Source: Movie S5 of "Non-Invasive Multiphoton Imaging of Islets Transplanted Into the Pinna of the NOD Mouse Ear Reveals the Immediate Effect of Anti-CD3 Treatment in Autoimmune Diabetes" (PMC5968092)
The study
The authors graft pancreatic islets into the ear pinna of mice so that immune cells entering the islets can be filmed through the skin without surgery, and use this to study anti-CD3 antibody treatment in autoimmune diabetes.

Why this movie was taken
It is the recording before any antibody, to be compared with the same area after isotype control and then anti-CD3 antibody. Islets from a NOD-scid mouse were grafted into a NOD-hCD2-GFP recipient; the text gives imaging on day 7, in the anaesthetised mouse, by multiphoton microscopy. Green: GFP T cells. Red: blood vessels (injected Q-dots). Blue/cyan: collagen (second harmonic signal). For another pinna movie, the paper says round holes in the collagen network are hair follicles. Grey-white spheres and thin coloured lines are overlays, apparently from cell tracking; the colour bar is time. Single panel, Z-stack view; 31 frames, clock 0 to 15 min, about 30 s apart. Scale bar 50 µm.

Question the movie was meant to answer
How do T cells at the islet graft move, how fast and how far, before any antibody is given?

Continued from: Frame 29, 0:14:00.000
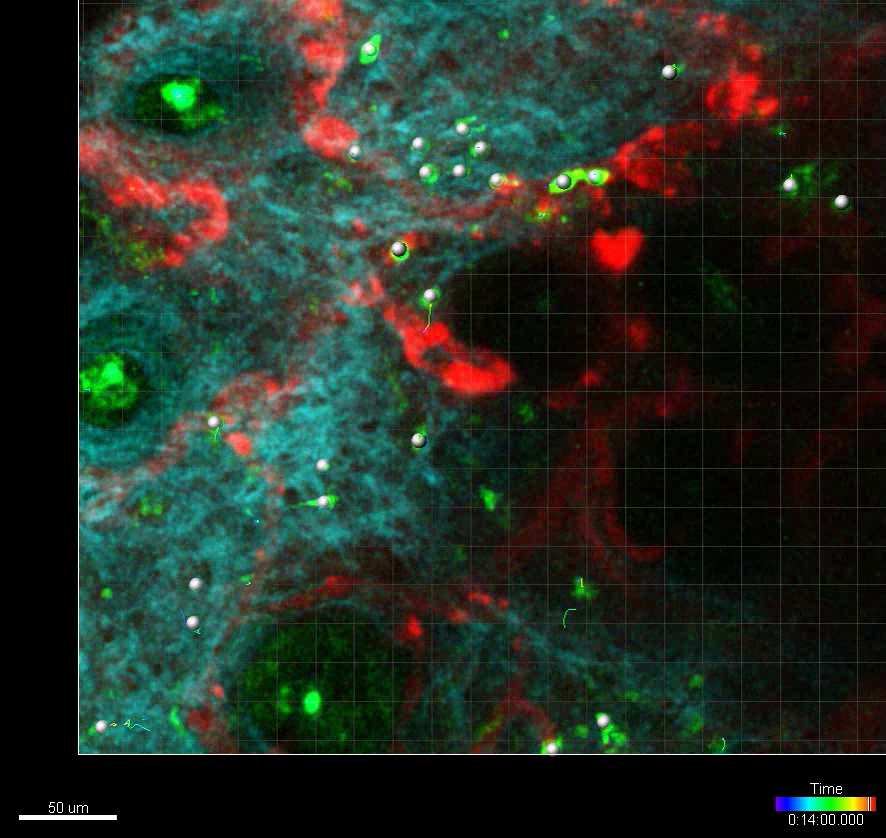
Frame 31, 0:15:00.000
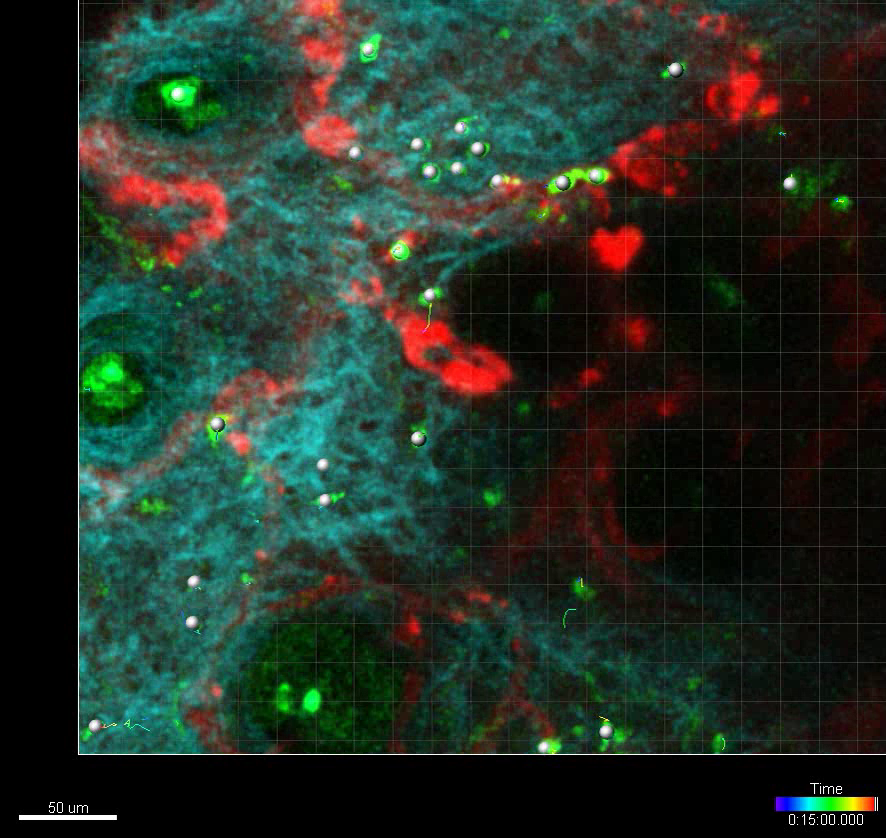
T cells end the baseline still mostly held in place, but a few have travelled. At the lower-left dermal edge, a GFP-positive cell advances about 3-4 µm in this minute, while the follicles barely move. Its overlaid path, broken into two tracks, spans roughly 25-30 µm, so I understated baseline range for this cell. It moves away from the presumed islet tissue, whereas the T cell at the collagen edge has moved toward it and now shifts only about 1 µm. The two directions give no sign of shared attraction to the graft.

The T cell outside the central vessel stays in the collagen-poor gap as a two-lobed body and does not return to the wall.

Below the left vessel, the dermal T cell's process shortens and the lobe on its opposite side lengthens, with the body shifting only 1-2 µm. Its outline is therefore active on both sides; actin polarity may have switched while the body stays anchored, although focus also changes slightly.

The elongated cell beside the lower-left follicle stretches to about 25 µm at 14:30 and is still that long, though thinner and dimmer, at 15:00; it has not left. At the lower graft margin, a marker shifts about 5 µm while GFP signal stays roughly in place. The upper-vessel pair holds its position throughout.

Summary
Recipient T cells reach the grafted ear through blood vessels and search the dermis by reshaping and slow crawling. Through 15 minutes, most tracked cells ended within about 5 µm of their starting points. The perivascular cluster barely moved, and the upper-vessel pair broadened (4:00) and merged into one GFP band (12:00) without leaving.

A minority moved. One cell above the lower-left follicle made a single burst (2:30-4:30). A lower-margin cell crawled from at least 4:30 to 9:00 with a pause. A lower-left cell and an untracked cell at the collagen edge moved slowly for most of the recording. A fifth cell, overlapping the central vessel until about 6:00, extended beyond its edge at 7:30 and stood clear by 12:00, which fits exit from the vessel. A bright one-frame streak along the left vessel (7:30), and weaker candidates at 6:00 and 11:30, fit T cells passing in blood.

Focus swung in and out: collagen dimmed to about 3:30, brightened to about 8:00, then dimmed to about 13:00. This probably caused several appearances and losses, including much of the strand "probing" below the left vessel. What holds most cells (adhesion, antigen contact or dense collagen) is unresolved.

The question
Before antibody, most T cells were confined and a few crawled, mostly slowly. Frames at 0:00, 7:00 and 15:00 show the cluster and vessel pair in place. The burst crawler covered about 8 µm at 4 µm/min. The lower-margin cell was fastest, about 7 µm/min from 4:30 to 6:00 and 4 µm/min from 7:00 to 9:00. The lower-left and collagen-edge cells each covered about 25-30 µm at about 2 µm/min, and the cell leaving the central vessel about 17 µm. For comparison, 83% of transferred Th1 cells in control-treated inflamed ear dermis averaged above 2 µm/min (PMC7393769), so this field looks unusually static, though the cells and inflammation differ.

The movie answers this partly. Thirty-second sampling, marker jumps and depth drift make speeds approximate; automated tracks include a follicle core and miss a real crawler. Few T cells are visible within presumed islet tissue, so this mainly describes surrounding dermis. It cannot show any antibody effect.

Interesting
1. The central-vessel T cell may have crossed the wall during the recording. In culture, T cells push protrusions through endothelial junctions and then crawl beneath the endothelium, slowed by confinement (PMC5810271); the outward lobe followed by the body resembles this. It could instead have crawled off the outer wall. I am confident that it moved outward, less so that it began in the lumen. In the isotype-control recording of the same area, a T cell at this site stays outside the vessel. Endothelial and basement-membrane labels with high-resolution depth sections would settle it.

2. The strand below the left vessel looked like repeated probing, but it reappeared several times on one line, and a second strand below the central vessel often came and went with it as focus changed. Standing processes drifting through the focal plane explain this more simply, although real shape change is also present. In the isotype-control recording, a T cell near this site trails such a strand as it moves, which suggests a cell tail. Faster, focus-locked imaging with membrane and F-actin reporters would test this.

3. The large collagen-poor compartments may not be islet. Two contain faint, fixed GFP-channel spots near their centres, which dim and return with focus, resembling deep hair cores; resident T cells remain possible. I hold this loosely. It matters because the collagen-edge crawler moved toward this side while the lower-left one moved away, so any claim about attraction depends on where the islet is. Insulin-reporter grafts, spectral separation of autofluorescence and GFP-negative recipients would settle it.

